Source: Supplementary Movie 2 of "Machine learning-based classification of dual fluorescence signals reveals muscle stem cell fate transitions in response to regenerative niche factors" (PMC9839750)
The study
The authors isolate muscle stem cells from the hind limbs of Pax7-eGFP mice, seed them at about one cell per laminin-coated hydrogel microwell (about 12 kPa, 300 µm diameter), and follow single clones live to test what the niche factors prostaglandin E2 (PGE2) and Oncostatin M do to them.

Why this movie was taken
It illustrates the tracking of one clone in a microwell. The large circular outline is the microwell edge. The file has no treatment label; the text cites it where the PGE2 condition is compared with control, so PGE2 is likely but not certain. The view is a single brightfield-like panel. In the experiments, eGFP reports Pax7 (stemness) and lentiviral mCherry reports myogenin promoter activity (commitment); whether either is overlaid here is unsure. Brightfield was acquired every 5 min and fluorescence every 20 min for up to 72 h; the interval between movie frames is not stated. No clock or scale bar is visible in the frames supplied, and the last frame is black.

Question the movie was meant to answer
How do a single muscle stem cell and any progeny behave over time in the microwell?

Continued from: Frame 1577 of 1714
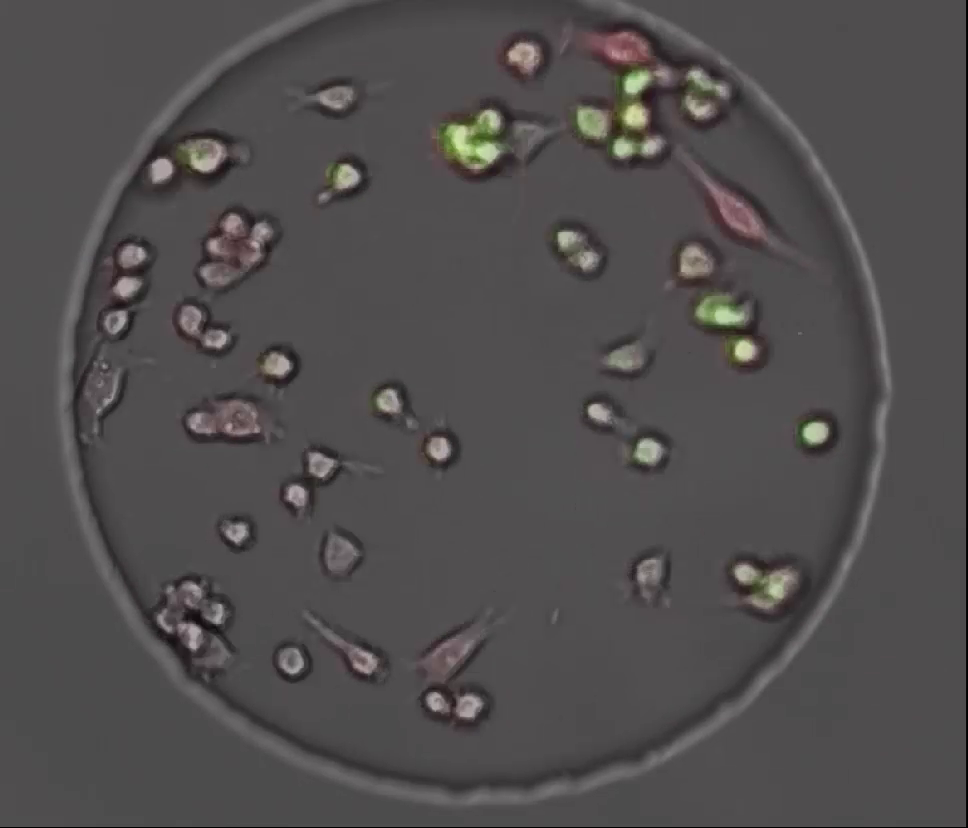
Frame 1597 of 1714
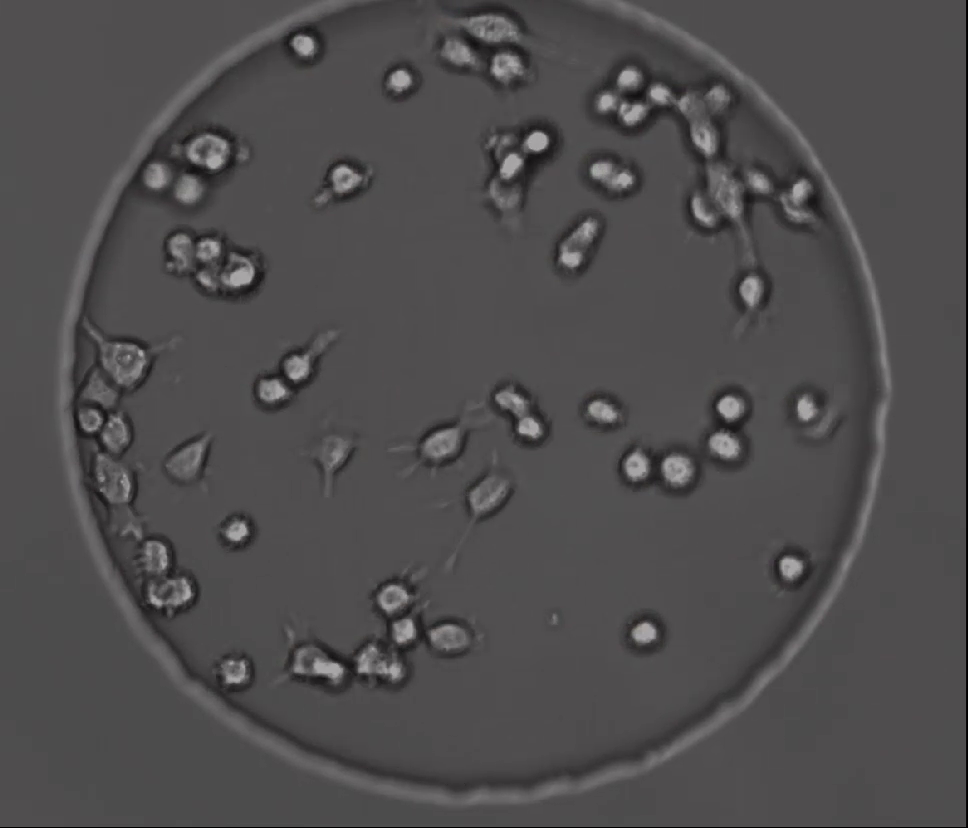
The clone is still cycling slowly and reshuffling quickly. The Pax7-bright round cell at the right edge swelled slightly, then split in place into two small, touching cells, another division by a Pax7-expressing cell. The count is roughly 65, so this may be a late sixth-round division or an early seventh; overlap prevents a firm call.

Both myogenin candidates kept their warm signal when fluorescence was last shown, partway through. One then crawled about 50 µm along the upper edge, away from the Pax7-bright group. The other shortened from spindle to oval, then probably stretched again among the upper-right cells. Their contacts are too crowded to show fusion, and their long shape is clearly reversible. The reporters are simply not overlaid now, so their absence is not loss of expression.

Overlays recur every eight frames; on the 20-minute fluorescence schedule, this interval lasted roughly 50 minutes. The first gap between rounds, about 260 frames, was then close to 11 hours, and the later ones, nearer 200, about 8.

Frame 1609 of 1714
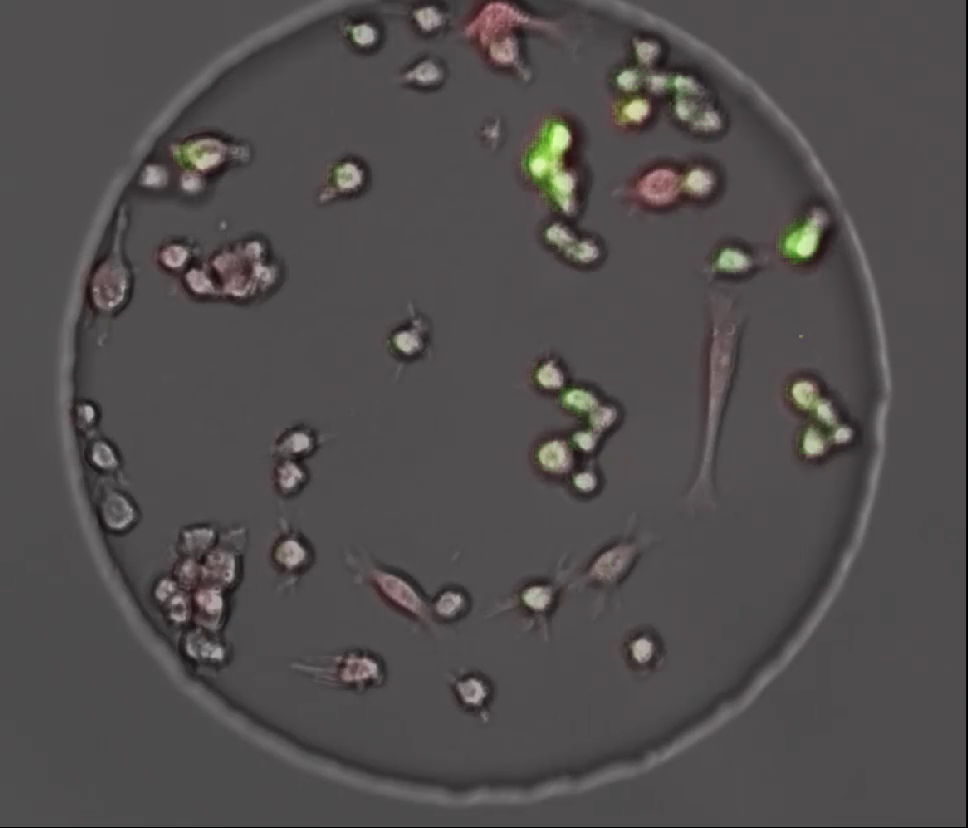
The clone is now mostly rearranging rather than dividing. It still has roughly 65-70 distinguishable cells, and no mitosis can be followed from start to finish.

Both myogenin candidates kept their warm signal and stayed within about 15 µm while their neighbours roamed. One is spread at the upper edge; the other alternated between spindle and oval and now touches a paler cell. If the signal is mCherry, that persistence strengthens the case for a stable committed minority. Their limited movement could reflect the slowing expected with commitment, though it could also be a short pause.

Pax7-eGFP remains intense in the compact upper-middle cluster and a small group at the right edge, so cells with opposite reporter patterns coexist.

On the right, one of two adjacent spread cells probably stretched within a few frames to about 80 µm. Its warm signal is faint, so this looks more like reversible spreading than a myotube. The lower-left cluster tightened mainly as cells crawled together, with outlines kept; fusion is not shown.

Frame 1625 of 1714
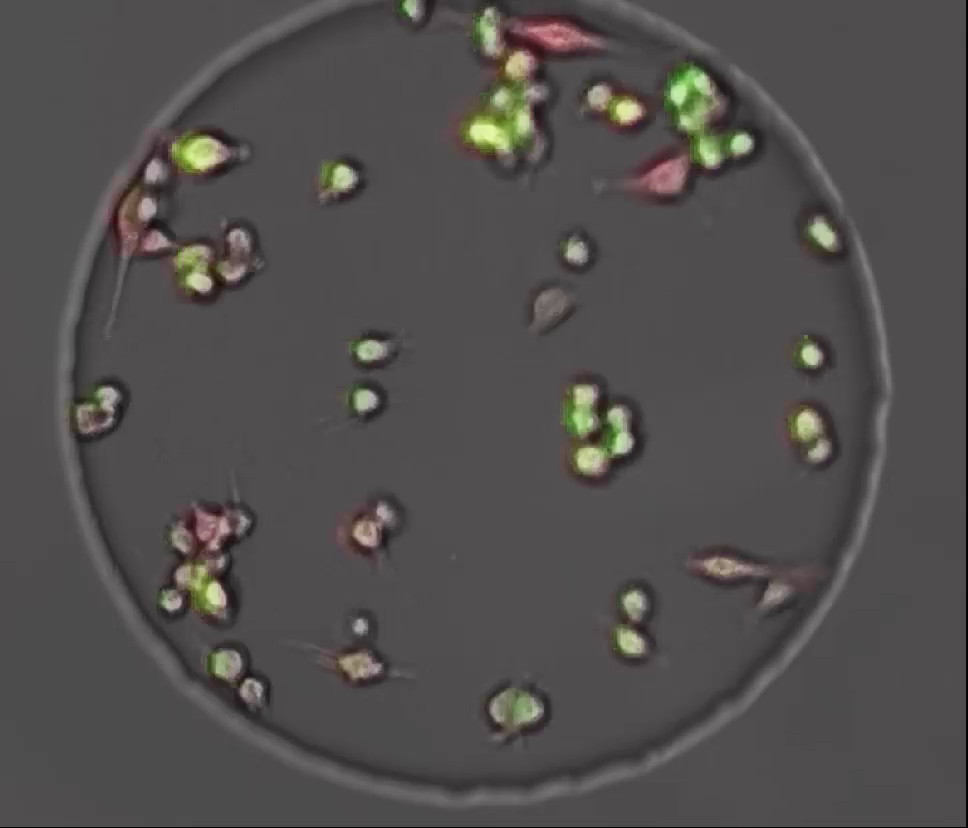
The clone is still in a migratory, mixing phase, with roughly 60-70 distinguishable cells and no division clear from start to finish. The broad two-lobed body near the bottom could pass for cytokinesis, but it formed when two separate cells crawled together.

The 80 µm cell shortened as it moved along its long process toward the lower right, and the likely same cell was about 50 µm long on reaching the well edge. That supports reversible spreading rather than myotube formation.

The two main myogenin candidates keep their warm signal: one became a spindle along the upper edge, while the other barely shifted as round partners came and went. A spread cell at the left edge and one in the lower-left cluster now also look warm.

Both reporters became brighter at once, most of all on the left. In two cells at the upper left that hardly moved, Pax7-eGFP and the warm signal each roughly doubled within about 40 minutes. Two reporters of opposite fates doubling together in the same cells fits a change in exposure, illumination or display better than gene induction, so the newly visible cells on the left, warm or Pax7-positive, may have been expressing earlier. Some compact cells carry both signals, so the reporters may not be mutually exclusive, although channel bleed-through is possible.

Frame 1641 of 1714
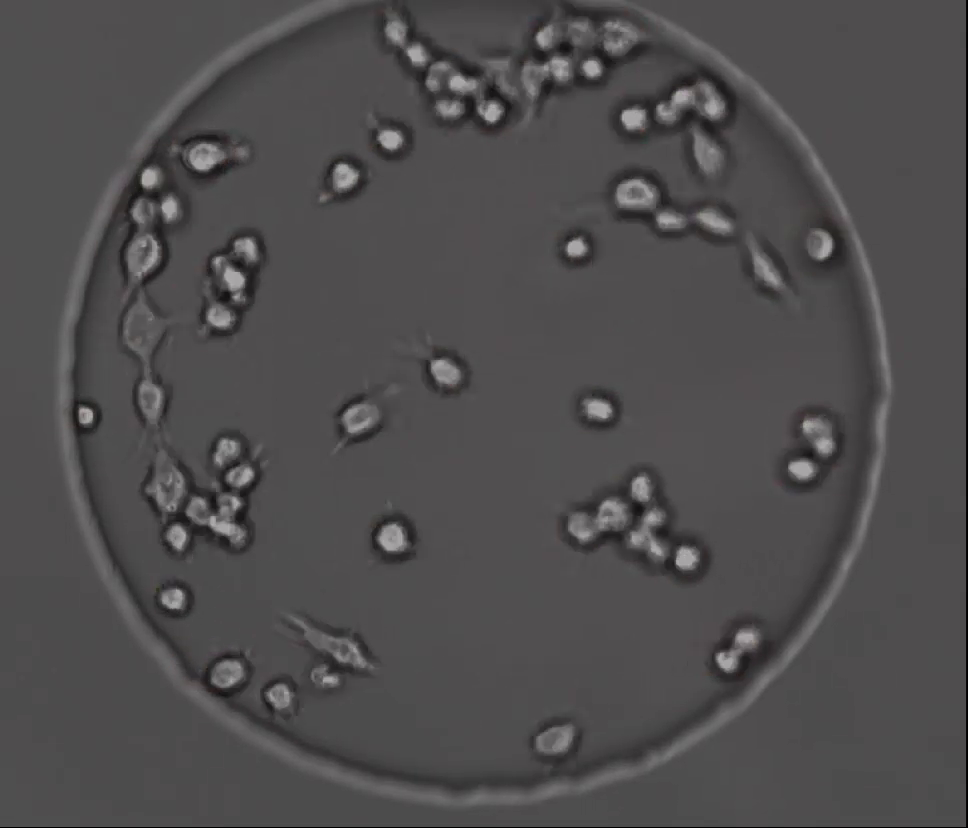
The clone is still remodelling its contacts, with about 65-70 cells and no division traceable from start to finish. The two-lobed body near the bottom separated into two cells, as expected of neighbours that had only touched.

Along the left wall, spread cells have lined up end to end through thin processes. Myoblasts align this way before fusing, but migrating cells also follow edges and one another, and these keep separate bodies with narrow necks between them. The group right of centre briefly flattened, then regathered within a few frames, and the long cell near the right edge probably joined it.

Both main myogenin candidates were still warm when fluorescence was last shown. The lower one stayed within about 15 µm while spreading, then compacting, as two neighbours lined up beside it; the upper one is now lost in the crowd. More warm cells are visible around the lower-left cluster, but Pax7-eGFP also stayed raised on that side after the joint brightening of both reporters. Part of this apparent spread of commitment may therefore be easier detection rather than new myogenin activity, even if the signal is mCherry.

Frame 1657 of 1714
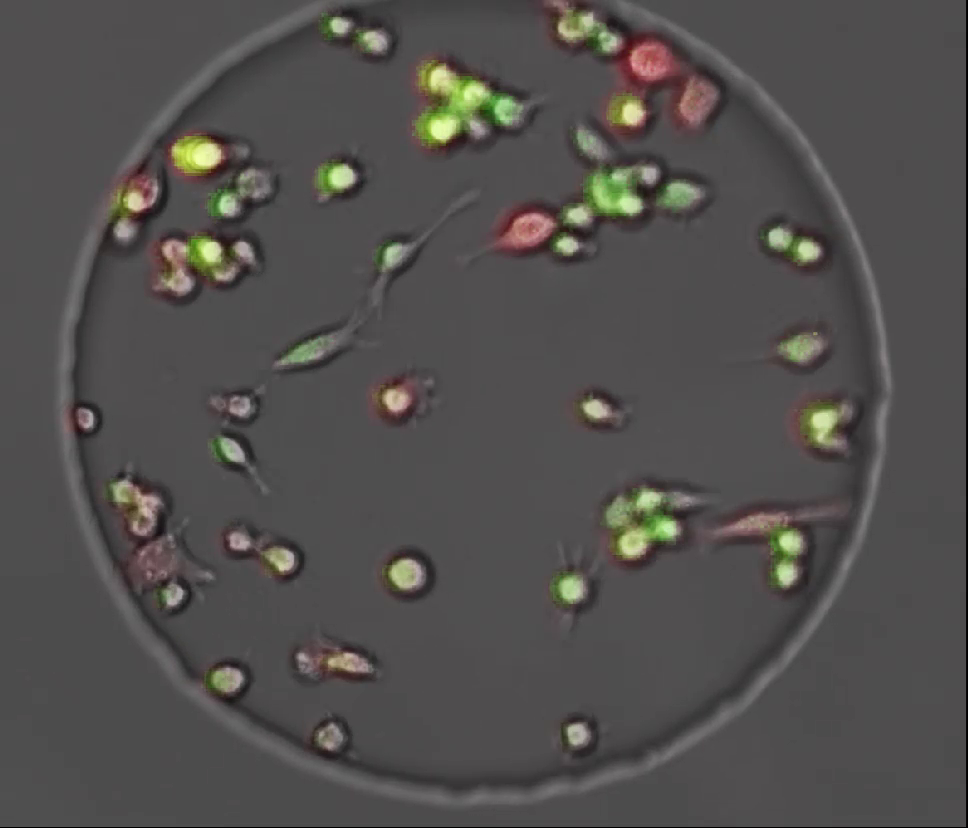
The clone is still mixing, with about 65-70 cells and no division clear from start to finish. Near the right wall a round body opened into two small bodies that drifted apart, touched again, and both carry Pax7-eGFP. That resembles a division, but two touching cells had occupied this spot shortly before and probably stacked on each other, so they more likely just moved apart again.

The lower myogenin candidate left its earlier spot, stretched a long process, and crawled about 40 µm inward as a spindle. I read its limited movement too readily as possible slowing with commitment; it was at least partly a pause. Pax7-bright cells crowded against it, yet the reporters stayed in separate bodies, which argues against fusion because merged cytoplasm would share them. The upper candidate is probably the warm round cell by the upper-right wall, beside a second, weaker one.

The end-to-end line along the left wall broke up, so it was transient contact. Two stretched cells near the centre carry modest Pax7 signal, another sign that elongation alone does not mark commitment.

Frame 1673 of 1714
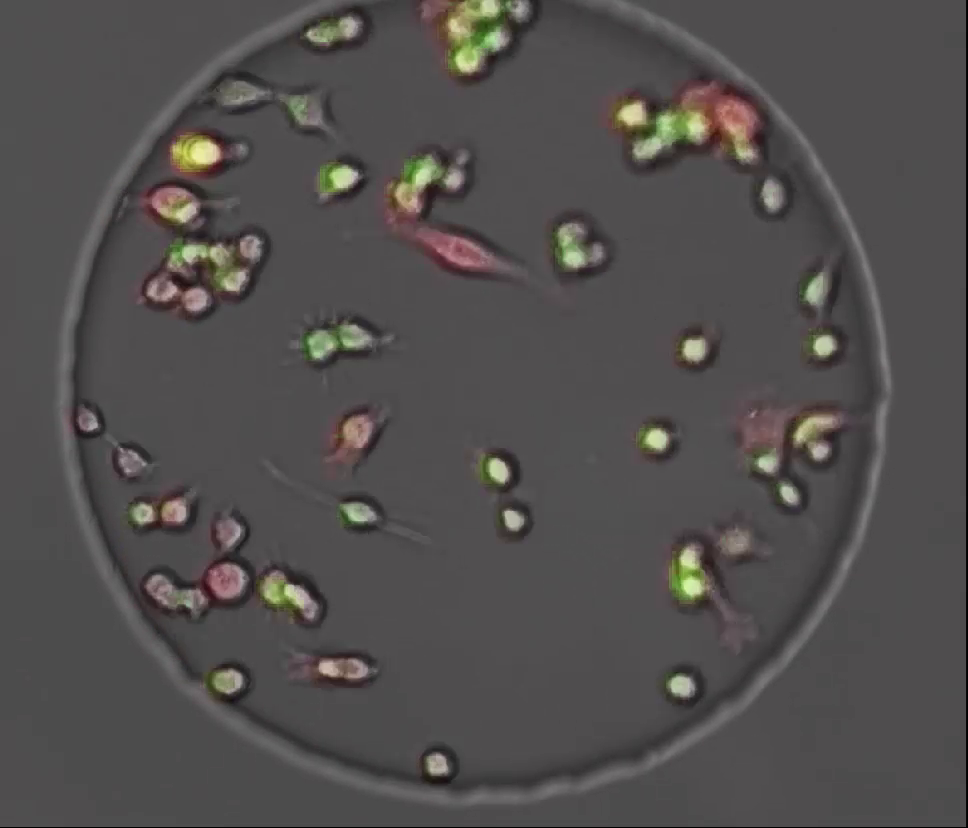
The clone is still cycling between rounded and spread forms, with roughly 60-65 cells and no division traceable from start to finish. The lower myogenin candidate crawled about 25 µm farther from the upper-right wall, stretching into a spindle some 70 µm long including processes. It left behind the Pax7-bright cells that had crowded it and stayed a distinct body, so that contact was not fusion. Its tail end now touches another Pax7-positive group.

The upper candidate stayed by the wall while compact cells gathered around it, and a strong Pax7-warm boundary persists there. In the lower-left cluster, one large round cell is now clearly warm. If this is mCherry, it is another candidate for commitment, though rounding concentrates signal.

Near the centre, a round cell became a thin bipolar cell about 60 µm long within some eight frames, yet carries Pax7-eGFP; the two stretched cells seen earlier have meanwhile shortened or moved away. This fits rapid, reversible protrusion rather than differentiation.

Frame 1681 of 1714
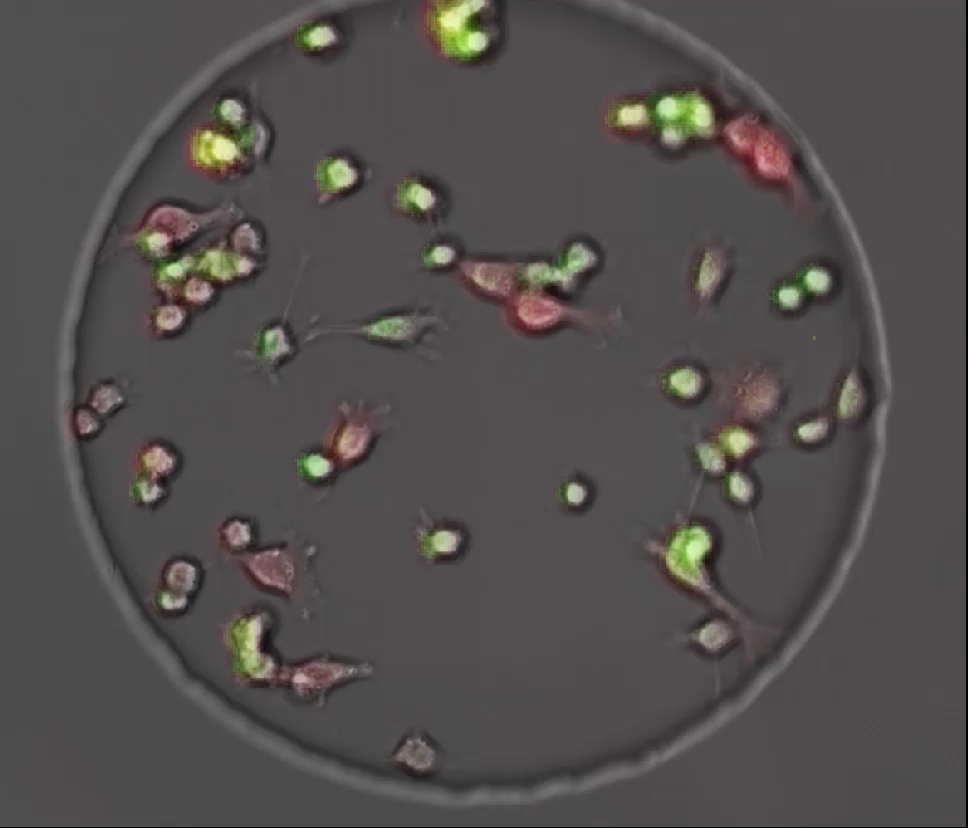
The clone is still migrating and exchanging neighbours, with roughly 60 distinguishable cells. The lower myogenin candidate crawled nearly 40 µm along its leading process while its body shortened from spindle to oval, a rapid protrude-and-pull-forward movement. A paler cell carrying both signals lined up behind it, while Pax7-positive cells touched from the side. Their unequal signals and visible outlines indicate contact rather than fusion, although alignment can precede fusion in other myoblast cultures.

By the upper-right wall, two strongly warm cells have moved slightly apart from the Pax7-bright group, making their opposite patterns easier to separate. If the warm signal is mCherry, at least two relatives there have activated myogenin. The large round candidate at lower left spread within a few frames and stayed warm, so rounding alone did not create its signal.

The thin bipolar cell near the centre probably retracted into a compact Pax7-positive cell, supporting reversible stretching. Two small Pax7-positive cells now touch near the right wall, but cells may simply have met there; no division can be followed.

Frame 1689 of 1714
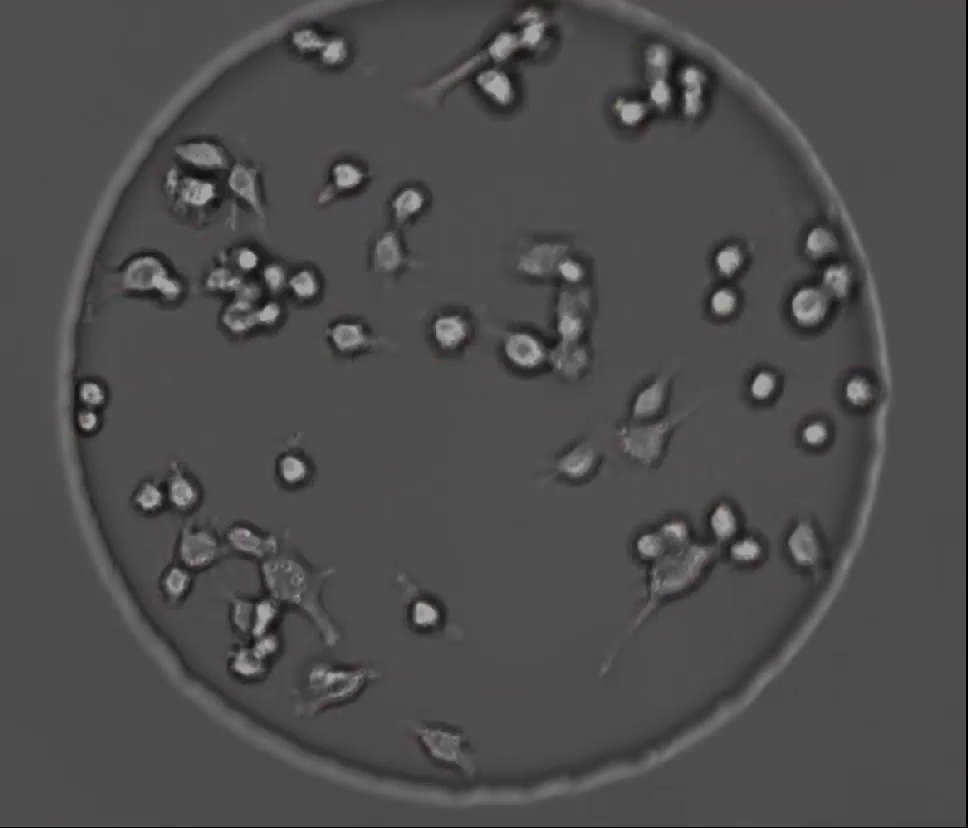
The clone is still turning over contacts quickly, with roughly 65-70 cells and no division clear from start to finish. Near the upper-left wall, a compact cell bright for both reporters, which had long barely moved, became surrounded on one side by small blebs while neighbours slid past it. Blebbing can accompany stress, early death or mitosis, and a ruffling cell underneath could look similar. The touching bodies there include those neighbours, so they do not show a division.

The lower myogenin candidate stretched into a bipolar spindle about 70 µm long, with a process at each end, and then probably shortened to an oval of about 17 µm within a few frames, moving little overall. This fits opposed protrusions followed by rapid release of adhesion, not a myotube.

By the upper-right wall, the two warm cells overlapped into what looked like one broad cell, then left that spot as separate bodies appeared farther down the wall. If those are the same cells, they had not fused, but the reporters are not overlaid to confirm it.

Below them, the spread cell under the Pax7-bright group probably swung its long process from lower right to lower left, repolarising while round neighbours clung to it.

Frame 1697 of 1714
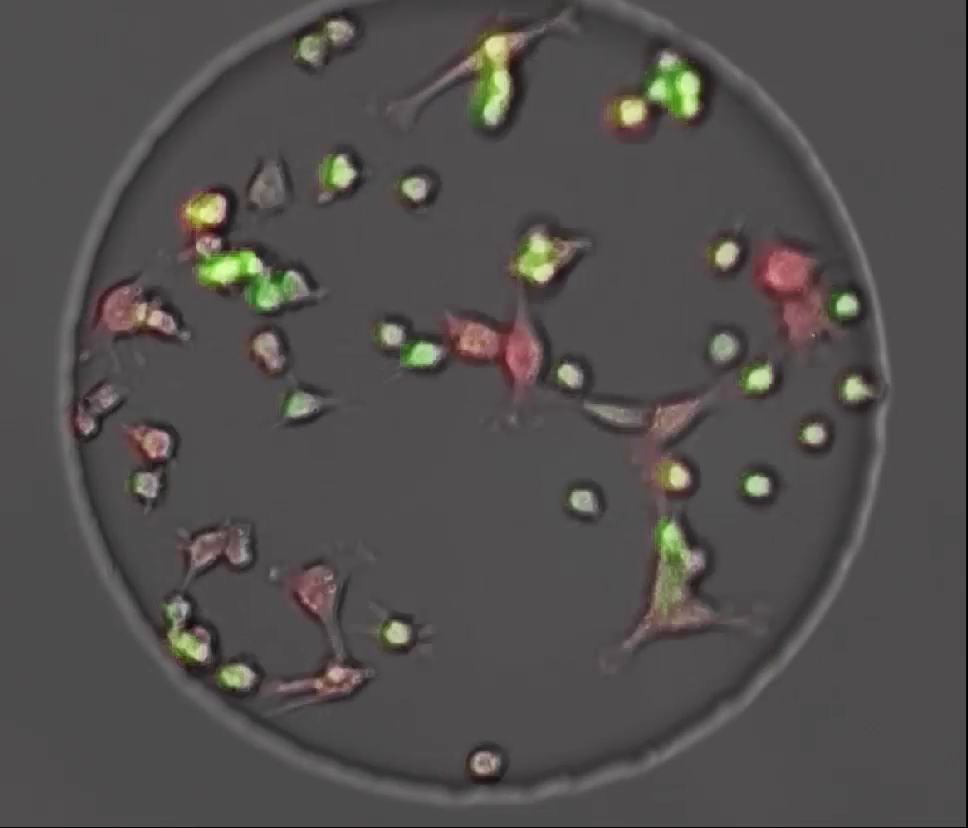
The clone still pairs Pax7-positive cells with a strongly myogenin-reporting minority, assuming the warm signal is mCherry. With reporters shown again, two separate warm bodies lie beside the upper-right wall, supporting the view that their earlier overlap was not fusion, although they touch again.

At the well centre, two warm cells now touch. One is probably the lower candidate; the other may have crawled in or been hidden in the crowd, so this is not necessarily new myogenin activation. Their bodies remain distinguishable, one compact and one stretched to about 50 µm. Like-reporting cells touching could precede fusion, but fusion is not shown.

The spread cell at lower right keeps its lower-left process and has regrown one toward the lower right, so its earlier repolarisation was temporary. At the bottom edge, a spindle has probably rounded up, but rounding alone does not mark mitosis. About 60-65 cells are distinguishable, with no division traceable. Near the upper-left wall, the blebbing cell probably persists as a body bright for both reporters, beside a much smaller body with little Pax7 signal. That inequality argues against fresh sisters; stress or early death is possible, but no cell is seen to disintegrate.

